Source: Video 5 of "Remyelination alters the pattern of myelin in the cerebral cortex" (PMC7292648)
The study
The authors use two-photon microscopy through a cranial window to image the same region of somatosensory cortex repeatedly in living, anaesthetised adult mice, before, during and after a diet containing cuprizone, a copper chelator used to kill oligodendrocytes. They trace individual myelin sheaths and compare them between sessions.

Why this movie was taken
It is one of three movies of the same example volume (100 x 100 x 100 µm, top 100 µm of cortex), each following a different set of traced sheaths. The Mobp-EGFP mouse expresses EGFP in oligodendrocytes, including their myelin sheaths (white). Magenta is a computer overlay: tracings of 24 sheaths identified at baseline, not a second fluorescent marker. Three stacks are shown in turn: baseline, 3 days of recovery and 5 weeks of recovery, after 3 weeks of cuprizone. Within each stack, the movie steps down from the pial surface in 1 µm steps; the printed number is depth, not time. Text cards appear between image sections. Scale bar 15 µm.

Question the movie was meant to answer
At the traced positions, how does the EGFP signal compare between the three time-points?

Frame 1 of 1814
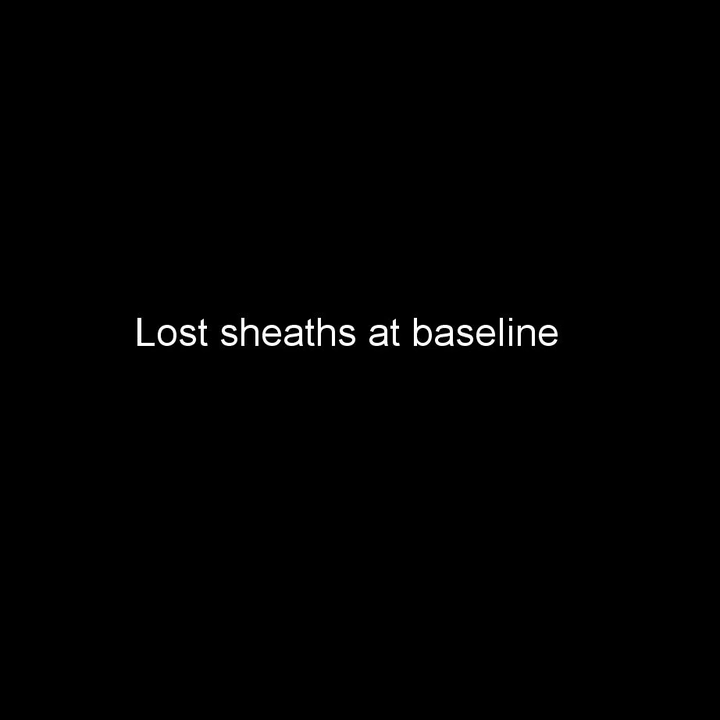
Oligodendrocytes in the upper cortex each extend many thin processes, and each process wraps a stretch of axon in compacted membrane to form a myelin sheath. From other work, these sheaths speed conduction and support the axon metabolically. In layer I many of them run roughly parallel to the pia, and coverage is patchy, so an axon can carry isolated sheaths separated by long bare stretches. In the Mobp-EGFP mouse, mature oligodendrocytes fill with EGFP, so a sheath's signal reports that it is present and still belongs to an EGFP-expressing cell; the axon itself is unlabelled.

Cuprizone kills mature oligodendrocytes, probably through metabolic stress, while many axons and oligodendrocyte precursors survive. Precursors can then differentiate into new oligodendrocytes, and the experiment asks whether these put myelin back at the 24 traced positions or leave them bare.

No tissue is visible yet: the card says only "Lost sheaths at baseline". The cortex about to be shown is in its state before cuprizone, so the traced sheaths should still be intact. "Lost" is the authors' label, assigned from later sessions, and whether EGFP disappears, and whether it returns, has to be judged from the stacks that follow.

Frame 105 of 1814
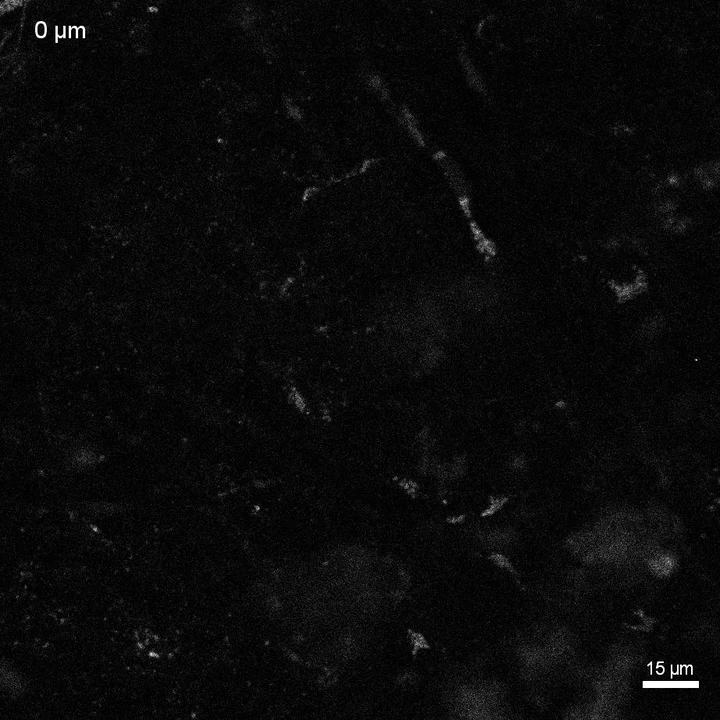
At the pial surface the cortex is almost free of myelin, which fits its anatomy: the meninges and the astrocyte endfeet of the glia limitans lie here, and the axons that oligodendrocytes wrap begin just beneath. The baseline stack opens at 0 µm with only scattered, dim signal and no traced sheath, so none of the 24 sheaths reaches this plane.

The signal that is present looks mostly unlike myelin. Short, granular, irregular patches and one long, uneven, interrupted strand lack the smooth, even calibre of a sheath. They are probably autofluorescent meningeal or perivascular cells, such as macrophages loaded with lipofuscin, though a sheath grazing the plane could contribute to the strand. The broad, faint hazes may be out-of-focus tissue or vessels.

This emptiness is therefore the normal starting condition at the surface, before cuprizone, and says nothing about demyelination. The test begins deeper, where traced sheaths enter.

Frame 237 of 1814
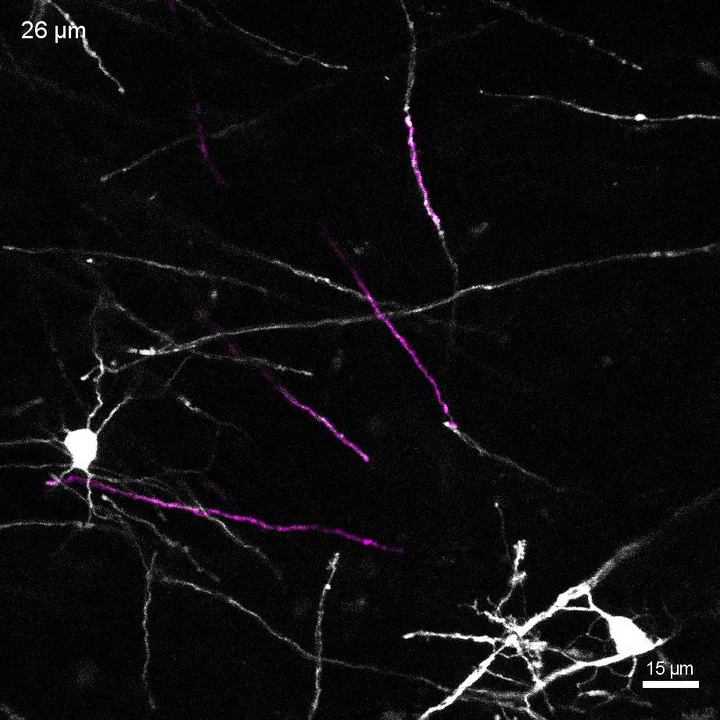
Below the pia, the baseline cortex becomes a sparse network of myelin. The change is one of depth, not time. An oligodendrocyte enters at the corner of the field by 8 µm, so the faint fibres there at 0 µm were probably its processes, while the surface strand soon fades, supporting a non-myelin source.

By 26 µm, a compact oligodendrocyte soma sends out fine branches among slender sheaths, and a traced sheath passes just beneath it, although which cell makes that sheath cannot be told here. EGFP shows along or through much of the tracing in five segments, some dim as they leave the plane, fitting sheaths intact before cuprizone. Two traced segments continue into untraced EGFP; these may be neighbouring sheaths on one axon, meeting at nodes too narrow to resolve.

The brightest cell, with thick arms and bushy tufts, looks unlike a typical myelinating oligodendrocyte. It may be an astrocyte or vessel-associated cell, so EGFP alone should not be read as myelin.

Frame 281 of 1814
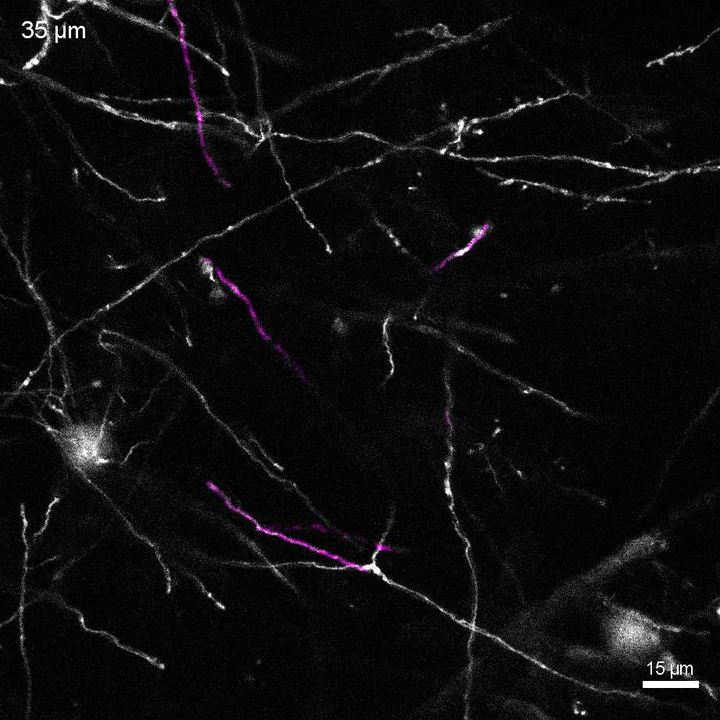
Nine micrometres deeper in the same baseline stack, the myelin network becomes denser and runs in more directions, as sheaths climb or descend through the cortex. The compact oligodendrocyte's soma falls out of focus by 35 µm, while its fine processes still fan out below it, so one cell serves a volume of tissue rather than one layer.

Traced sheaths leave and enter at different depths. The one beneath this soma fades, and a neighbour takes over; it ends at a bright junction where untraced EGFP continues and other fibres converge. This may be a myelinated axon branch point, or oligodendrocyte processes meeting sheaths. Two other traced sheaths begin beside swollen EGFP spots, perhaps cytoplasm-rich ends or steep turns in depth.

One apparent node in my last note is now less certain, because a second, deeper fibre runs through the same place. The fading is depth, not loss of myelin.

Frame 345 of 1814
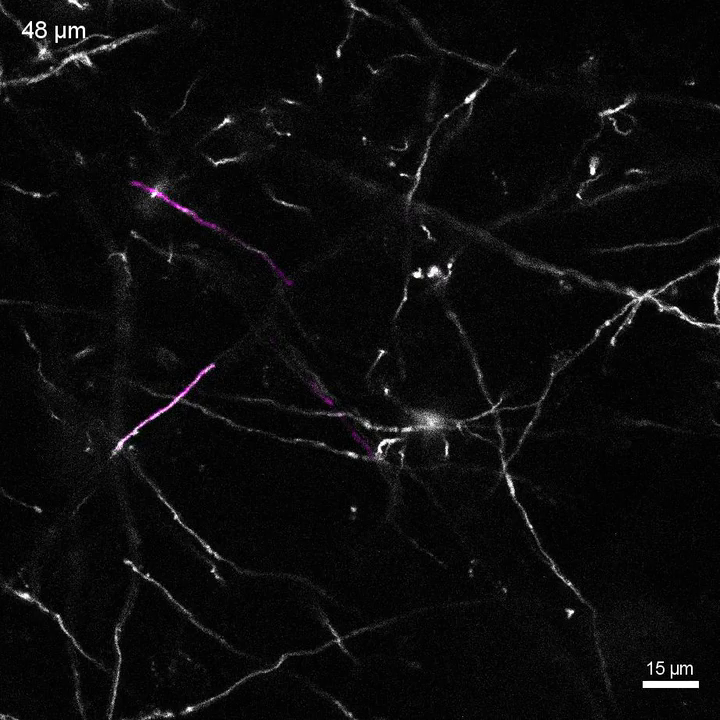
Between 35 and 48 µm in the same baseline stack, a single traced sheath can be followed as it descends obliquely. EGFP runs along it, brightest near its swollen upper end at 39 µm and along its lower half by 44 µm, so before cuprizone the sheath is intact. The swelling fades with no clear deeper continuation, which favours a cytoplasm-rich sheath end over a steep turn without proving it.

At the sheath's deep end, an untraced EGFP segment curves back up to the junction seen at 35 µm. That fits neighbouring sheaths along a branching myelinated axon, although processes of the cell soma now emerging close by, probably another oligodendrocyte, could contribute.

Two more traced sheaths come into focus with EGFP along them. One starts at a hub of radiating fibres just beneath the first oligodendrocyte, probably near its processes, but ownership remains unresolved.

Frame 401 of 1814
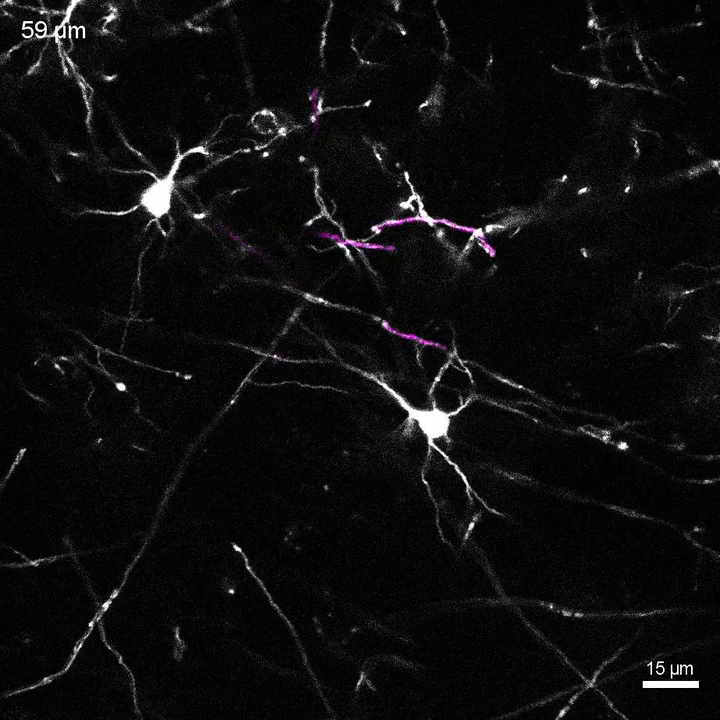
Two myelinating cells now show how their processes reach the sheaths they maintain. The soma emerging at 48 µm becomes a compact, EGFP-filled body by 52 µm, with tapering arms that split into thin branches, which supports my reading of it as an oligodendrocyte. A second soma, probably another, fills in by 57 to 59 µm beneath the upper end of a traced sheath.

That closeness does not establish ownership. At 52 to 53 µm the sheath's far end meets a thin fibre from the first cell, and another thin branch bends toward the traced sheath at the hub, so this deeper cell could supply both. That weakens my earlier hint linking the hub sheath to the shallow oligodendrocyte, though crossing fibres remain possible.

Deeper traced sheaths also carry EGFP. Fine branches meet two of them side-on, probably cytoplasmic links to parent cells, and a third continues into untraced EGFP. These remain intact baseline sheaths; fading is still depth.

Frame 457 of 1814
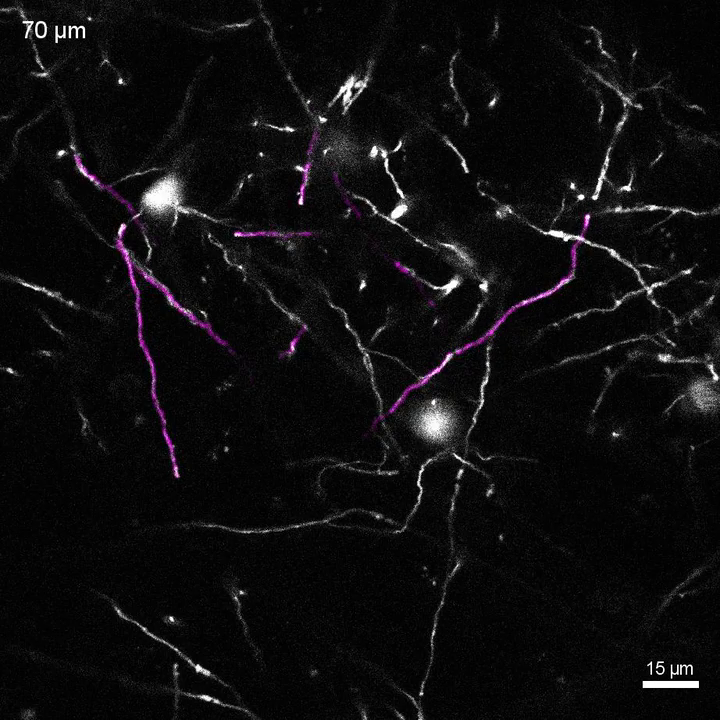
Nearly the full reach of the two myelinating cells is now covered, still in the baseline stack. Their somas blur by 70 µm, yet arms beneath the first, the one that emerged at 48 µm, lead into a long, thin EGFP fibre, probably an untraced sheath it maintains. A thin branch from the second cell meets a steep traced sheath side-on at 63 to 66 µm, the clearest candidate yet for a cytoplasmic link, though a crossing fibre is not excluded.

Deeper traced sheaths enter from 63 µm. The longest descends past the first soma, with EGFP visible through much of its tracing; its upper end lies beside untraced EGFP, perhaps a neighbouring sheath across a node. Two others diverge from almost the same point near the second cell, as at a branching axon or where two axons pass. A short segment barely shifts over 10 µm, so it runs steeply in depth. Another soma emerges at the edge. Myelin here remains intact.

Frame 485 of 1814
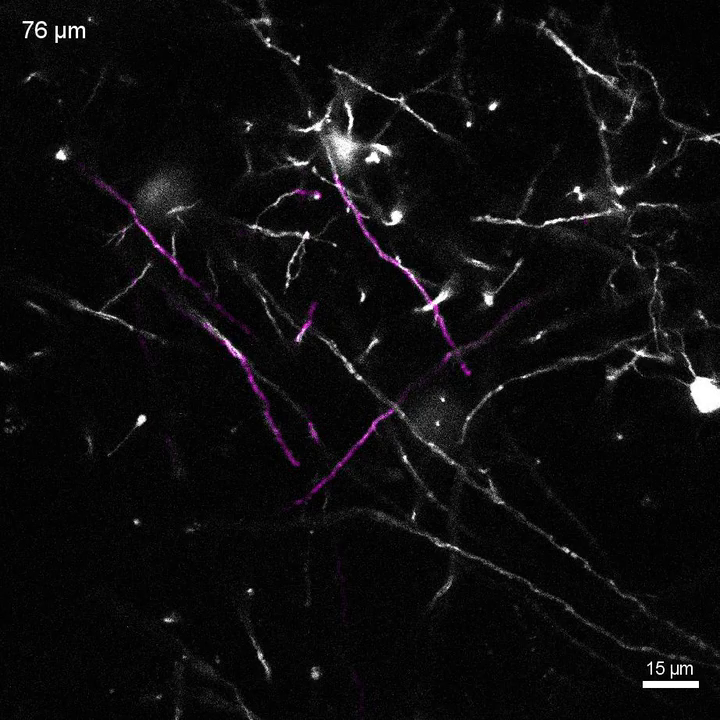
Deeper in the baseline stack, more oligodendrocytes take over as the two followed since 48 µm drop out of focus. The edge cell is now a compact, EGFP-filled soma with a process leaving it, and another probable oligodendrocyte comes into focus beside the upper end of a traced sheath. That sheath, seen only in pieces at 70 µm, becomes nearly continuous by 76 µm. Untraced EGFP also runs past this soma into the sheath's upper end, so it may be a neighbouring sheath on the same axon, or a process of the cell.

The second of the earlier pair still has fine arms beneath its blurred soma. One thin branch curves to a short traced segment at 75 to 76 µm, another candidate cytoplasmic link. Beneath the first cell, the fibre joined by its arms continues far across the field, so it may be several sheaths in series rather than the single sheath I suggested.

A faint fibre diverges from another traced sheath toward a traced segment just coming into focus, perhaps at an axon branch. Myelin remains intact; the fading is depth.

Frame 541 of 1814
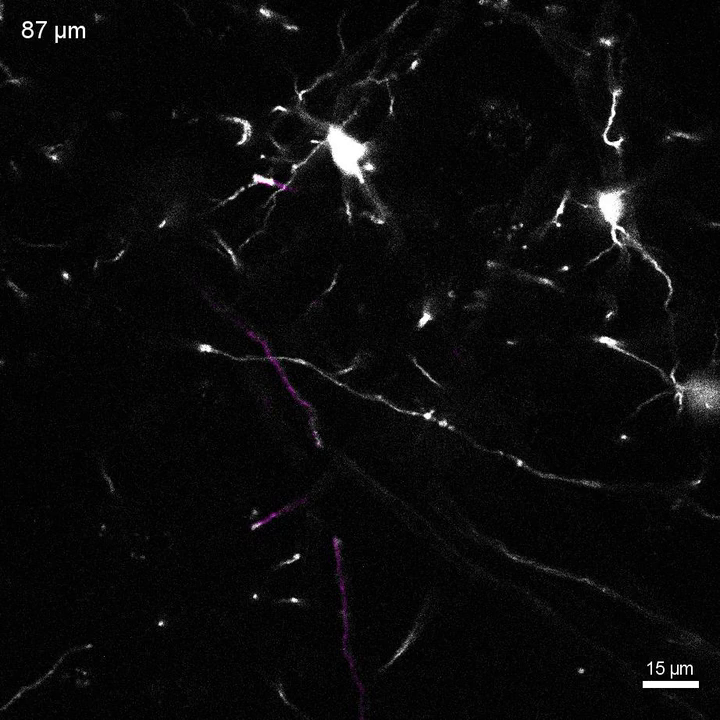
The oligodendrocyte beside the upper end of a traced sheath comes into full focus in this baseline stack, showing by 80 to 83 µm a compact soma with many tapering, branching arms. One thick arm runs just beneath the sheath and curves near its midpoint, but no join is clear. At 87 µm another branch reaches a steep, short traced sheath, the one I tentatively linked to the second of the earlier cells, so its ownership is now less certain.

The long sheath that runs past that second cell is continuous by 80 to 81 µm, and the segment just coming into focus at 76 µm is its lower part. At its deep end untraced EGFP carries on along the same course, perhaps a neighbouring sheath across a node.

A further probable oligodendrocyte soma fills in by 87 µm. A fibre with short side spurs is less smooth than a sheath and may be an unmyelinating process or another cell type. EGFP still follows the traced sheaths as they pass through focus, so myelin remains intact.

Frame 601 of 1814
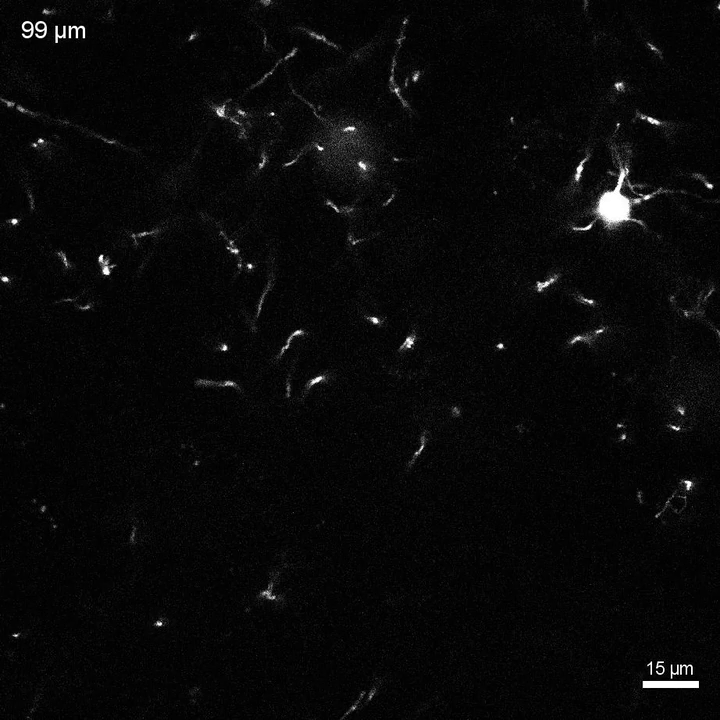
The baseline cortex has now shown nearly the whole volume before cuprizone, and the traced set ends above its deepest planes. Three traced sheaths leave focus by 91 µm; the short, steep one persists to 92 µm beside a branching EGFP fibre, then is gone by 95 µm. None appears at 99 µm, so the bare lower field reflects sampling depth and patchy myelin, not injury.

The probable oligodendrocyte that filled in by 87 µm is now a bright, round soma with curved arms, supporting that identity. At 91 to 92 µm one thin branch reaches a fork, where a thicker untraced segment brightens below, probably a sheath it supplies. Beneath the blurred soma of its neighbour, a forked process descends to a bright tip at 95 µm, perhaps another link to a sheath.

Most remaining EGFP is in short pieces, as expected where sheaths cross the plane steeply, perhaps near the layer I/II border.

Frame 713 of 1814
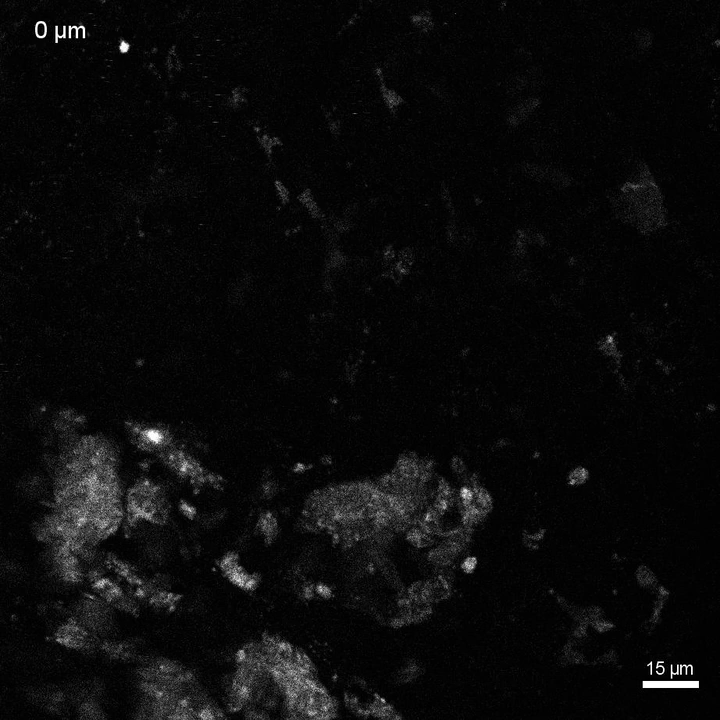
The cortex has passed through three weeks of cuprizone and three days of recovery, the point the authors label peak demyelination. By then the drug should have killed many mature oligodendrocytes, and from other work, their myelin can break down over days to weeks after the cells begin to fail, while precursors may already be starting to replace them. None of this can be judged yet, because the new stack opens at the pial surface, where the baseline also had no traced sheath.

The surface holds broad, granular patches, some tens of micrometres wide, among small rounded bodies and short irregular strands. These lack the even calibre of sheaths and are probably autofluorescent meningeal tissue and macrophages. They look more extensive than at baseline, which could mean a meningeal reaction to the window, but a slightly shallower or tilted plane would do the same. They are not evidence of myelin debris. The comparison begins deeper, at the traced positions.

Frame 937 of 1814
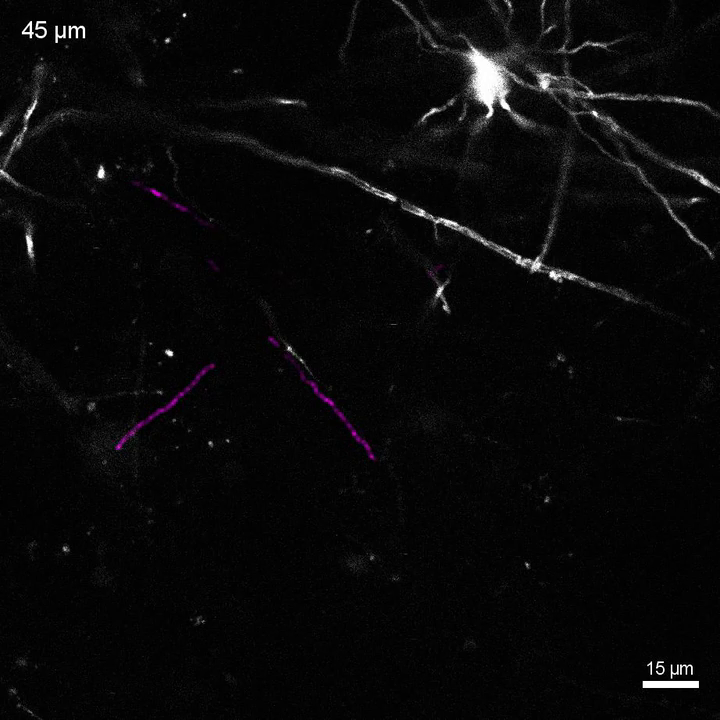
Three days after cuprizone, oligodendrocytes have lost nearly all the traced sheaths they maintained before it. From 7 to 45 µm, most traced paths are bare of EGFP: several long tracings cross nearly dark tissue at 23 µm, and two lower ones are largely dark at 45 µm. Depth alone cannot explain this, because other fibres are sharply in focus. Missing EGFP does not show that the axons are gone.

A round, process-free body at 30 to 38 µm lies only about 6 µm to the side of where the shallow baseline oligodendrocyte sat, among granules. It is probably that cell dying, though a phagocyte is possible. The thick-armed baseline cell is gone too.

Repair has already begun. A bright, branched oligodendrocyte at 45 µm stands where baseline had no soma, so it is probably new. Fewer than half of the clear fibres in this stack lie on baseline ones, so many untraced sheaths may be new as well. At one boundary at 30 µm EGFP stops almost where a tracing begins. A process from the new cell joins that stretch at 31 to 38 µm, so the neighbour could be spared or already replaced.

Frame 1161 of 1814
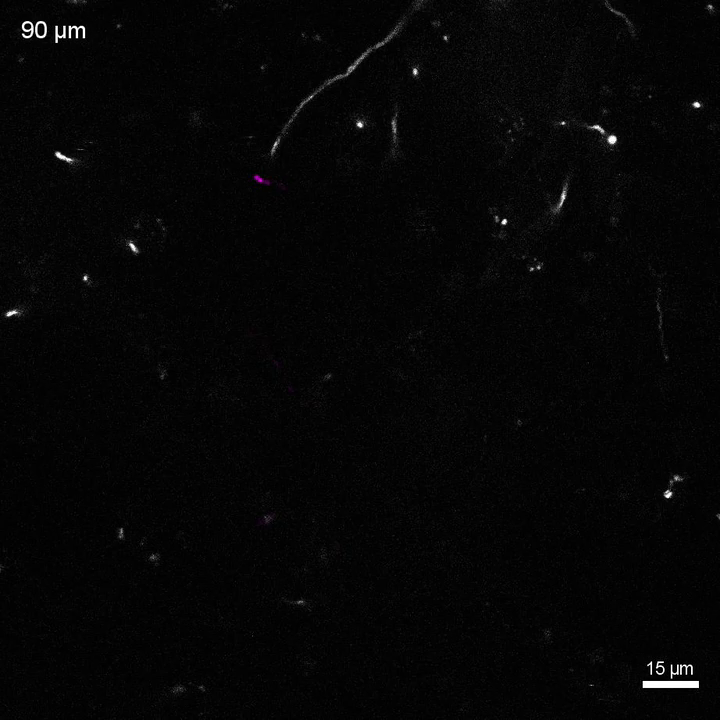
Sheath loss now extends through nearly the whole traced depth. Oligodendrocyte death is the likely cause, as each dead cell would take several sheaths with it. Long traced paths at 67, 75 and 83 µm, intact at baseline, cross dark tissue while other sheaths are sharp. The compact somas that filled in between about 76 and 91 µm at baseline have no counterpart at 75, 83 or 90 µm, and one of the two cells followed from 48 µm at baseline is gone without trace.

The other of that pair remains as a bare, round soma at 60 µm in its original place, with short stubs and beaded fragments around it. It is therefore an injured baseline cell that has lost most of its arms, not a newly differentiating one. The bright oligodendrocyte first seen at 45 µm sends branches to untraced sheaths, clearest at 52 and 75 µm; since no soma stood there at baseline, this large arbor was probably built during the diet or the first days of recovery. In other work, loss and formation also overlapped in early recovery (PMC12784134).

Thin fibres continue beyond some tracings at 60 and 83 µm on baseline courses, probably spared neighbours; another fibre crosses a bare path at 67 µm. Granules could be debris or autofluorescence.

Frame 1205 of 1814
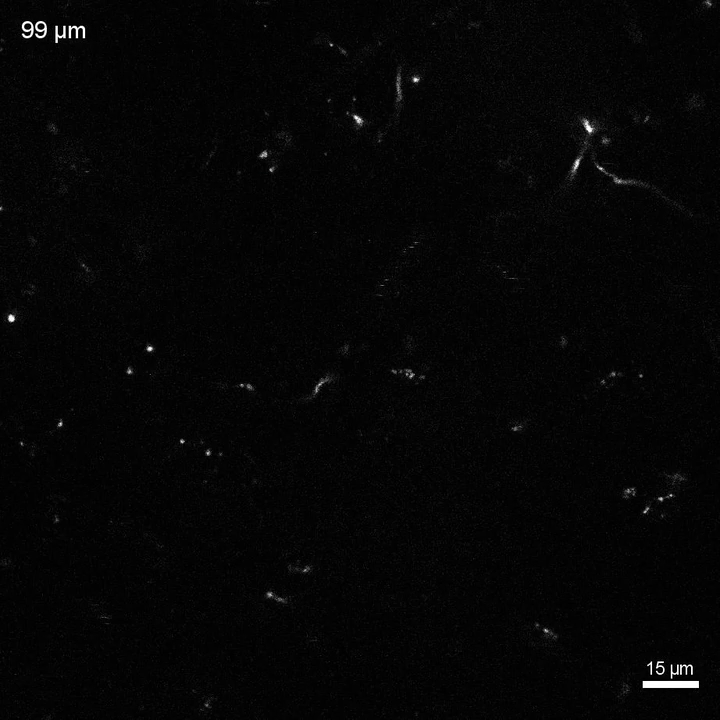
By its deepest planes, this cortex at 3 days of recovery has lost the last of the traced sheaths. The tip of the final tracing, the steep one that lasted to about 92 µm at baseline, carries no clear EGFP at 90 to 93 µm, although an untraced sheath is sharp to within several micrometres of it. A spared neighbour ending so close shows again that loss is selective. The tracing's own disappearance by 97 µm is depth.

The bright, round baseline soma at 91 to 92 µm still has no smooth, EGFP-filled counterpart, which strengthens the case that this parent cell died. Not all myelin is gone: steep fibres persist through many planes, and from 95 µm a thin, wavy process passes close to one, perhaps a branch point, a cytoplasmic link or a crossing.

Granules, one group roughly ringing a dark, cell-sized space at 93 to 97 µm, are probably lipofuscin in a neuron or phagocyte; myelin debris is possible.

